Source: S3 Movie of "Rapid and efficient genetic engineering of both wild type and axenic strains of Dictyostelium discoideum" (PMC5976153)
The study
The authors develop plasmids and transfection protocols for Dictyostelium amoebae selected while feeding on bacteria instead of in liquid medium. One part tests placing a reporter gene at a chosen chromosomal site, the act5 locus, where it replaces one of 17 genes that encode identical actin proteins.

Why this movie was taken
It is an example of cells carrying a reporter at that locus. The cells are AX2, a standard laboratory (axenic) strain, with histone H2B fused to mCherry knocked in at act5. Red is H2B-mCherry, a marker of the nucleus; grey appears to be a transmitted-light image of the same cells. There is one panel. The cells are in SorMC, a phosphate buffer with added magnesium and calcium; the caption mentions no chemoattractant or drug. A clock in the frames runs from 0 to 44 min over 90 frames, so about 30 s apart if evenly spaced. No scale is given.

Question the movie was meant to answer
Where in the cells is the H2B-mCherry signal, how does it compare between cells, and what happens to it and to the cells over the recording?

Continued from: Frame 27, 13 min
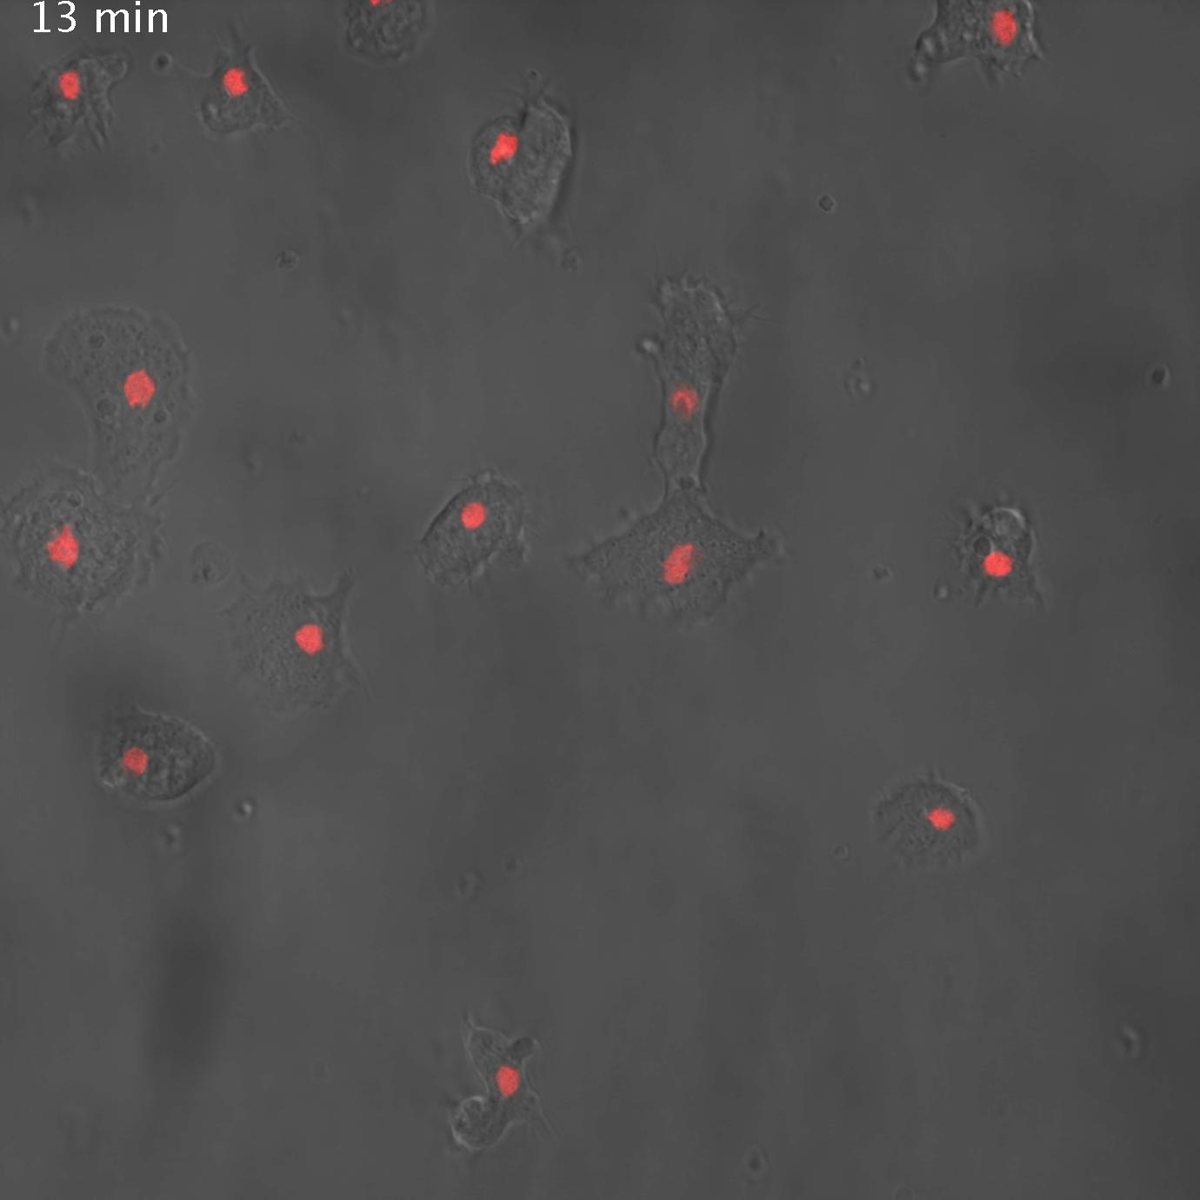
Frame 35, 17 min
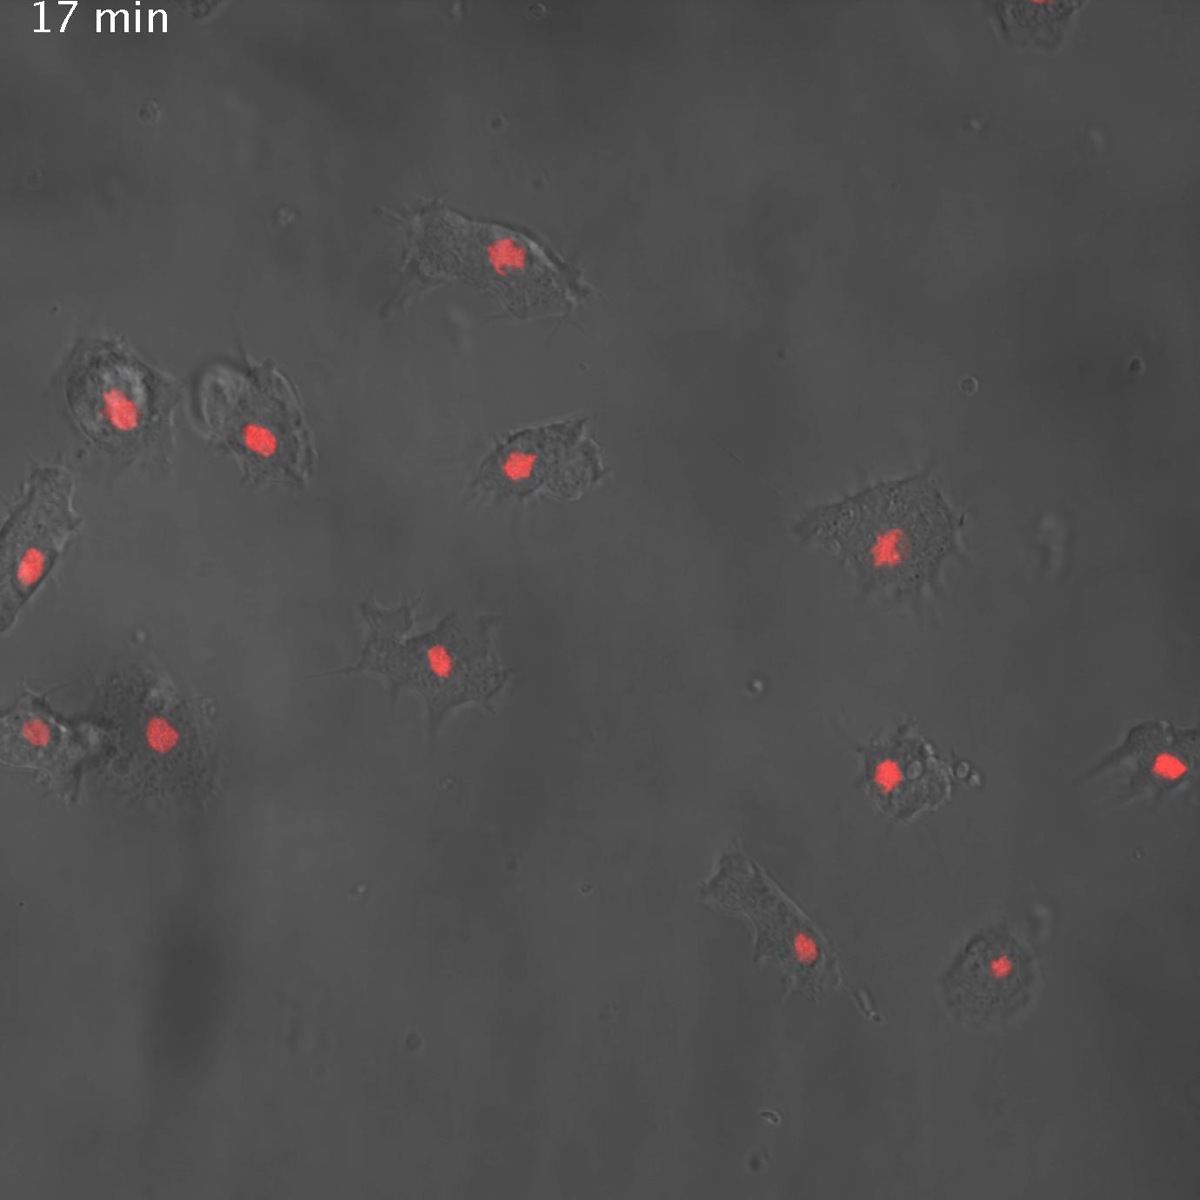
The overlapping upper pair still holds two separate cells: its hidden H2B-mCherry nucleus reappears as the cells crawl lower-left and partly separate. One nucleus becomes a bar, nearly vanishes, then returns compact, supporting squeezing and focus over metaphase. Later only one is traceable, probably because these cells overlap again or meet their left neighbour.

The spiny column cell and the broad cell below it draw out a thin bridge that parts. The column then crawls left and the broad cell right, so fronts on opposite sides probably pull against weak adhesion. The broad left-hand cell travels down and by 15 min touches two cells at once, the spread cell on one side and a smaller cell at its lower left. The spread cell then pulls away on a thin strand at 16 min while the smaller cell remains beside it, still without a stream.

The bottom cell reverses its leftward path and crawls persistently up and right, suggesting repolarisation. The right-hand cell with a cup-like lobe meets an entering cell and turns left, carrying rounded, vesicle-like structures. These could be macropinosomes, though cup closure is not resolved. No chromosome sets separate.

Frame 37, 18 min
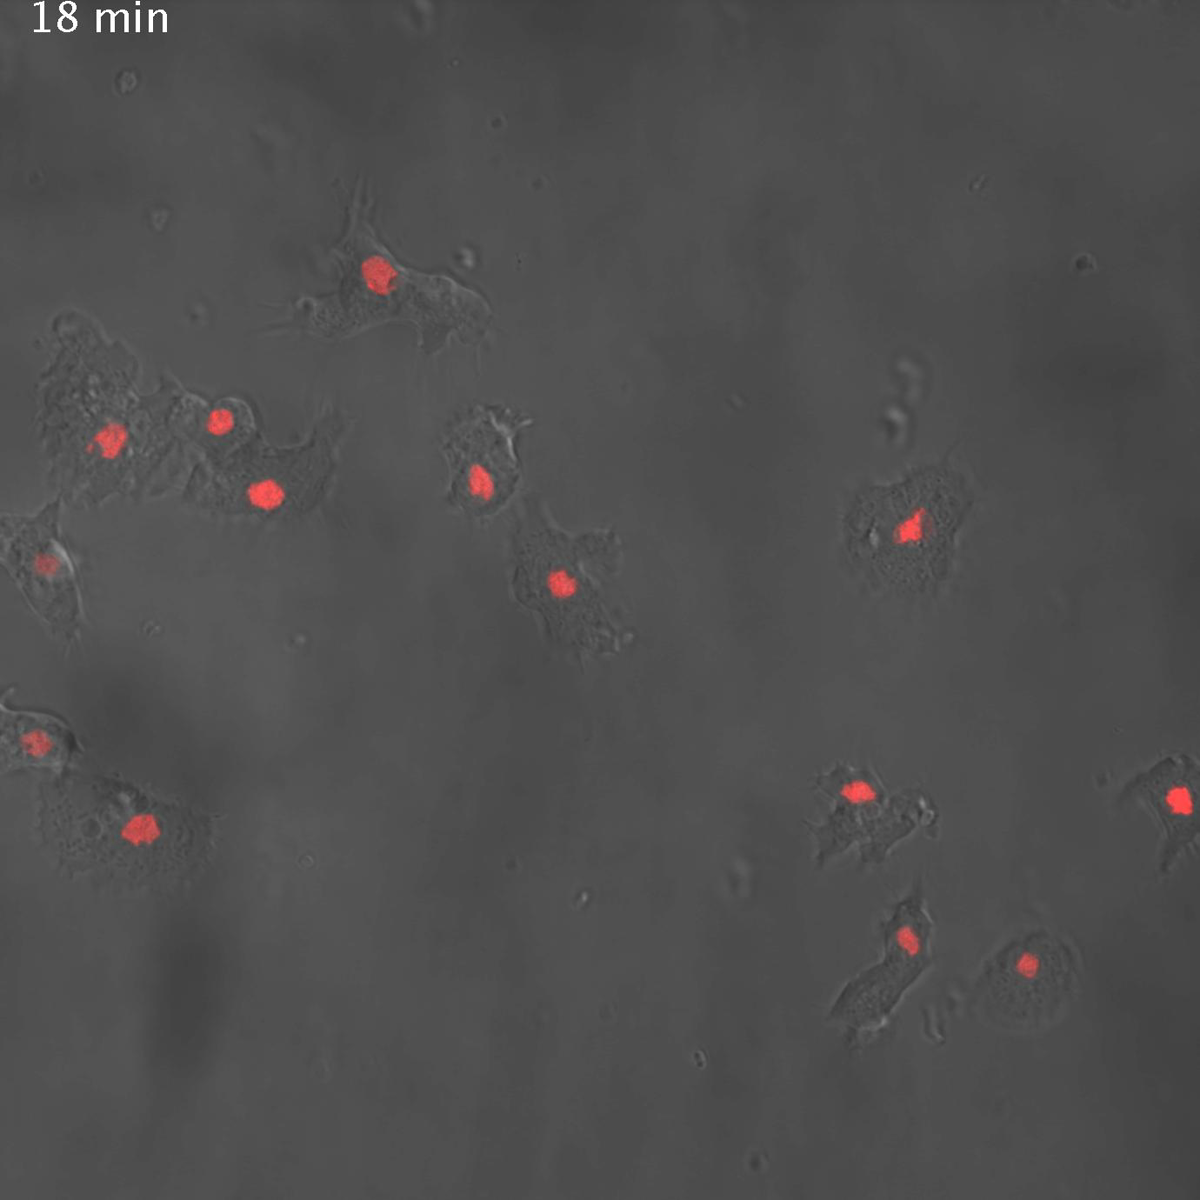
The overlapping pair proves again to be two cells: a rounded body on the shoulder of the spread cell, which lacked H2B-mCherry, now contains a bright compact nucleus while its partner keeps its own. The body was there before its signal, so a hidden nucleus coming into focus explains this better than division. Its smooth, cup-like outline therefore belongs to a rounded cell lying over its partner, not to a macropinocytic cup. The left neighbour meanwhile spreads from a contracted state and touches the pair.

The spiny cell near the center loses most of its spikes, elongates up toward the small cell above, then broadens away to the lower right, as if its front repolarised near contact. The broad lower-left cell crawls down, largely clear of its neighbour. The uppermost cell carries its nucleus about one body width left, mostly in the later half, while arms still point in opposing directions. No chromosome sets separate.

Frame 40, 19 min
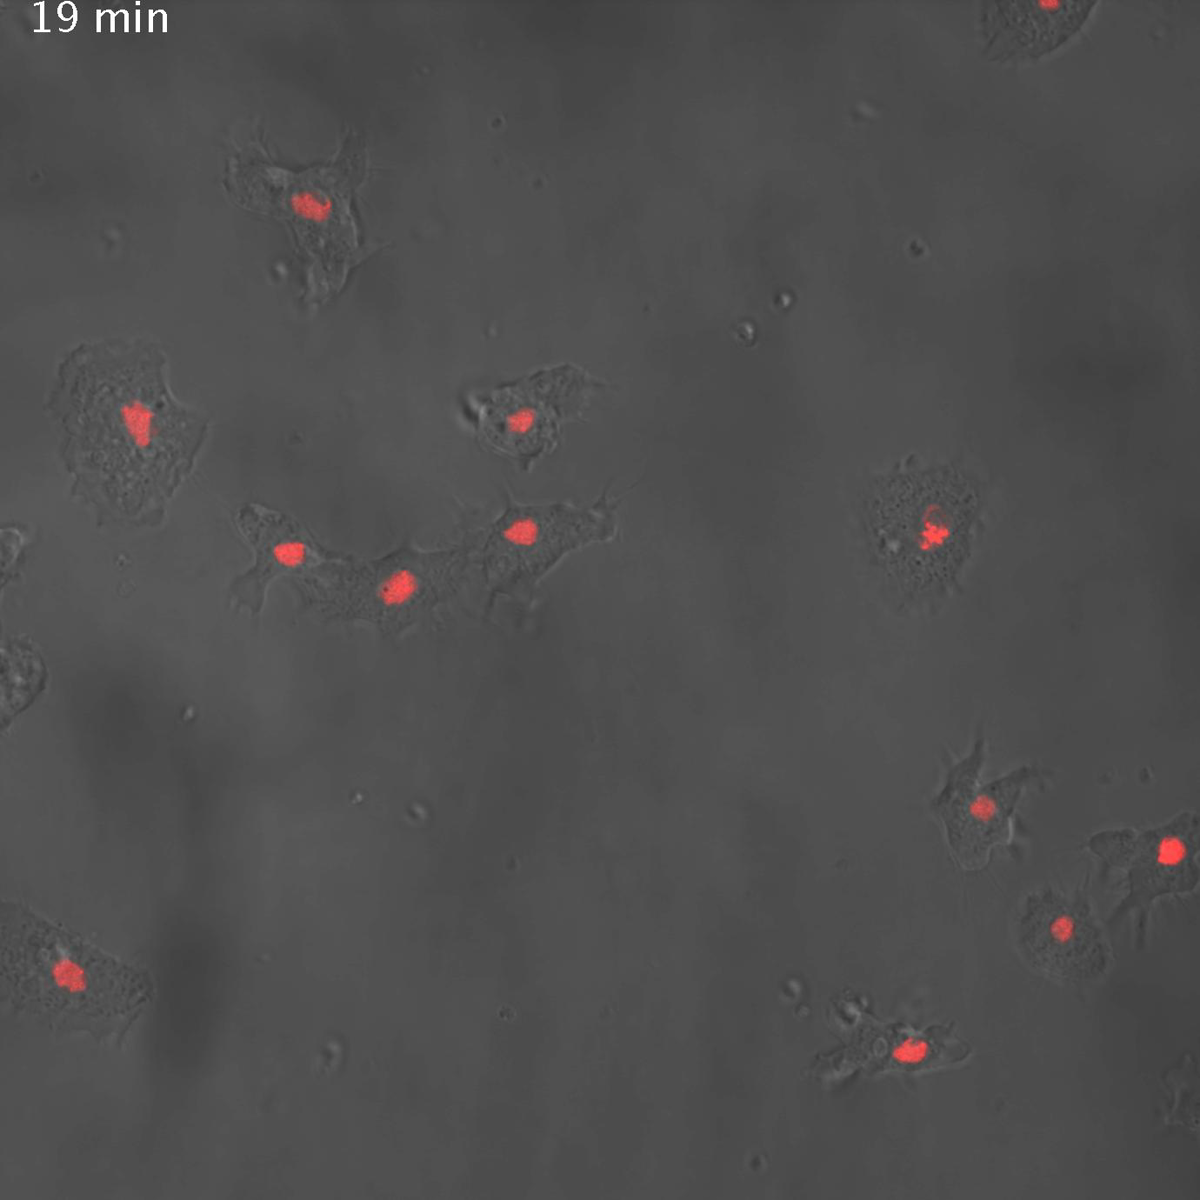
A right-hand cell is the first candidate for early mitosis: it barely travels, draws in its lobes until it is nearly circular, and its H2B-mCherry changes from one wedge to bright clumps beside a fainter loop. Chromosome condensation with a pause in crawling is possible, but a folded or tilted nucleus around a nucleolus would look similar. Two separated chromosome sets would be decisive, and none are visible.

Elsewhere crawling continues. The small upper-left cell leaves its broad neighbour and stays with its spread partner as both move lower-right. The spiny central cell first crawls right, then quickly reverses and meets that partner. This three-cell row forms from opposing approaches, so it is still not a stream.

At the lower right, the upper cell crawls down while the elongated one touches the round cell, then turns upward, so they exchange places. Two left-edge cells lose their nuclei from view only because they are crawling out of the field.

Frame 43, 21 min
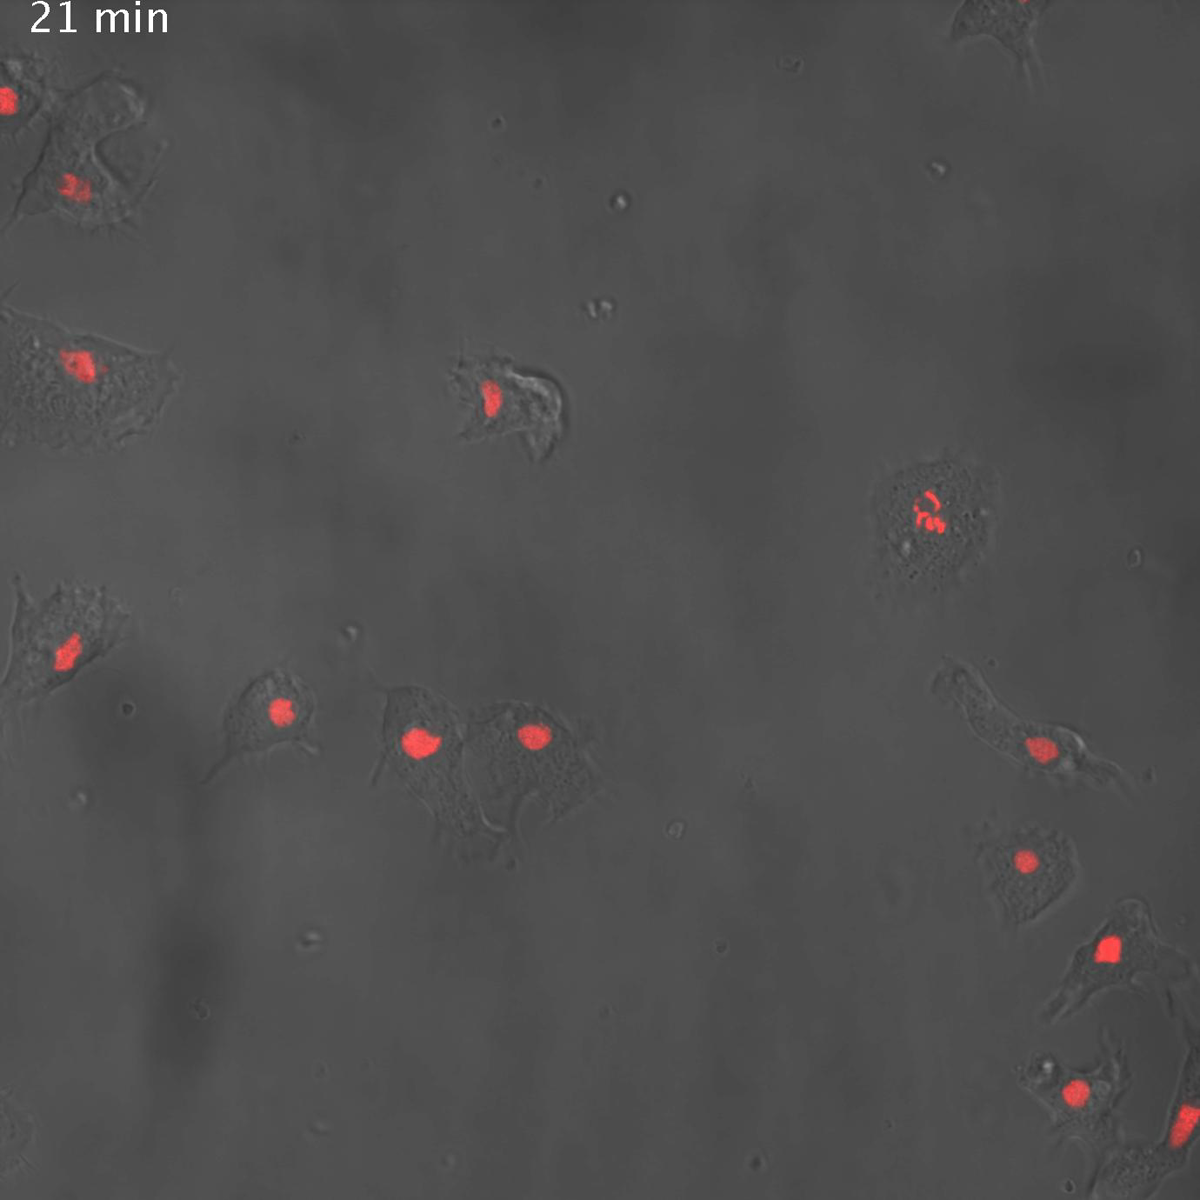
The round right-hand cell now looks to be in early mitosis: its H2B-mCherry has resolved from clumps and a faint loop into several separate bright, curved rods around a dim center, with dark gaps between them. Such individual bodies fit condensed chromosomes better than squeezing or a nucleolus, which would leave one continuous patch. The cell stays nearly circular and almost stationary while others crawl, as expected if mitosis dampens front formation. This is probably prophase or prometaphase, since no two chromosome sets have parted.

The three-cell row breaks: its left member pulls away, drawing a thin strand that disappears by the end, while its partners crawl down side by side with a nucleus each. The broad left-hand cell contracts and loses almost all nuclear signal, then recovers it as it respreads leftward, again favouring focus. The upper-left cell crawls about two body lengths toward the corner and meets an entering cell. One left-edge cell returns with its nucleus, confirming it had only left view.

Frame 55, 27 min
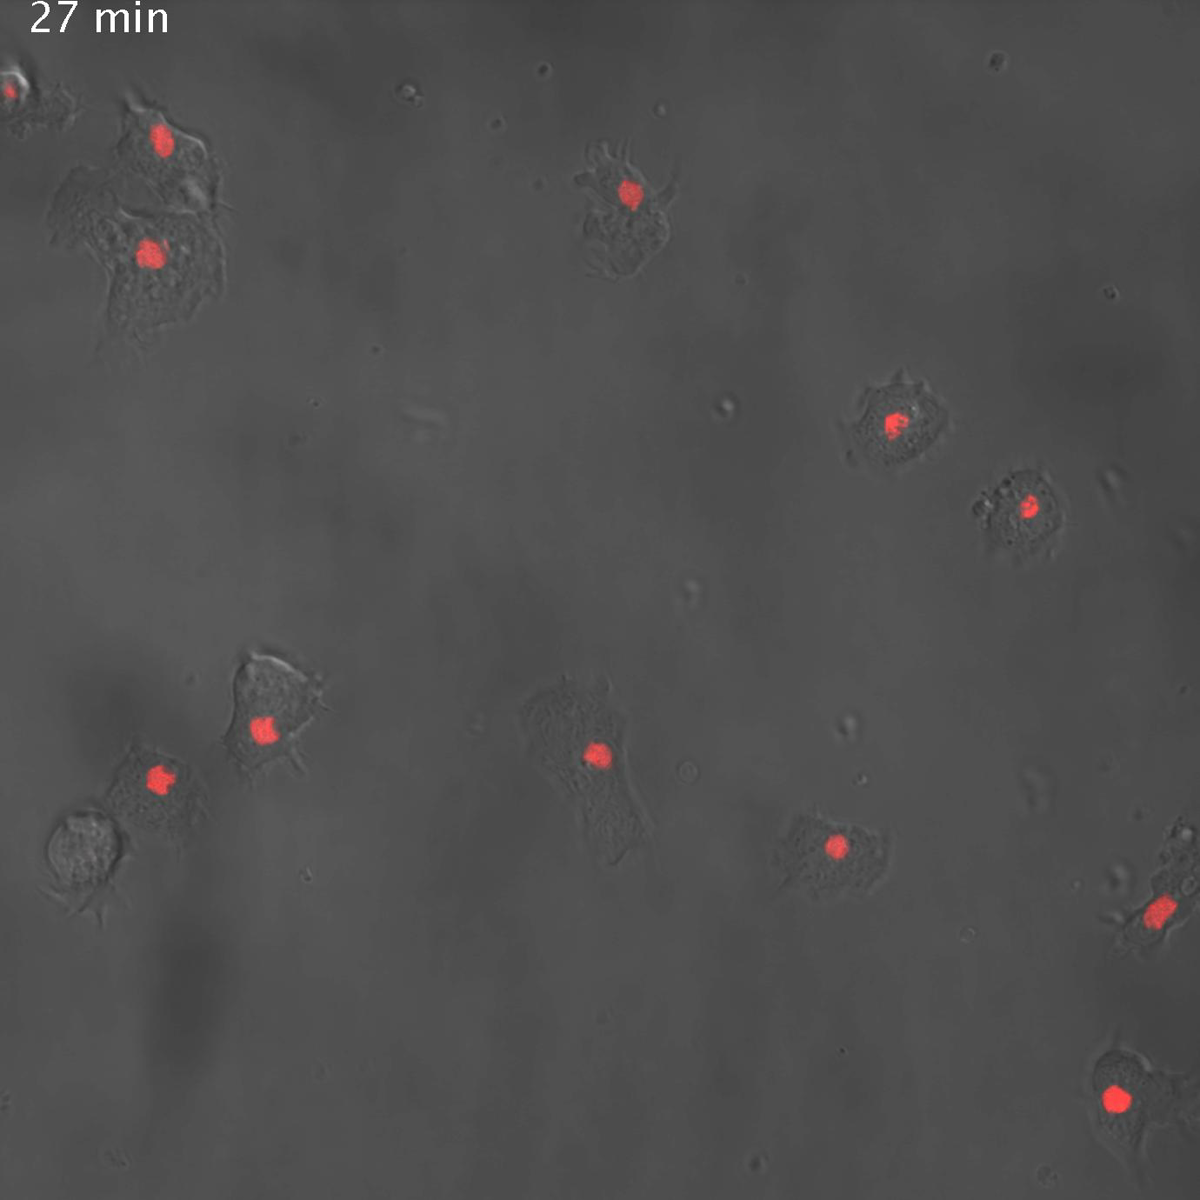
The right-hand candidate completes mitosis, giving the first confirmed division. Its condensed H2B-mCherry bodies gather into a short slanted bar by 22 min, probably a metaphase plate. At 23.5 min two compact sets have parted inside one cell body, and between 24 and 25 min their spacing nearly doubles, probably on an elongating spindle. A furrow pinches the cell between them at 25 min and narrows to a thin connection by 26 min, so cytokinesis follows anaphase within about three minutes; myosin II normally tightens the furrow but is not labelled here. Clumping to separation took about seven minutes, near the 10-minute M phase reported for Dictyostelium (PMC3386910).

The daughters then crawl apart, which may help complete separation. Their summed H2B-mCherry is about equal to the mother's, so the histone is shared out with the chromosomes and not lost. One nucleus holds nearly two thirds of it, though focus could explain the uneven split. Nutrient-free buffer has not blocked this division, perhaps because the cell was already committed.

The elongated neighbour briefly touches the dividing cell at 22 min, then crawls far up and left. A round lower-left cell shows only faint specks, then no signal; an out-of-focus nucleus is likelier than mitosis, but only its return can decide.

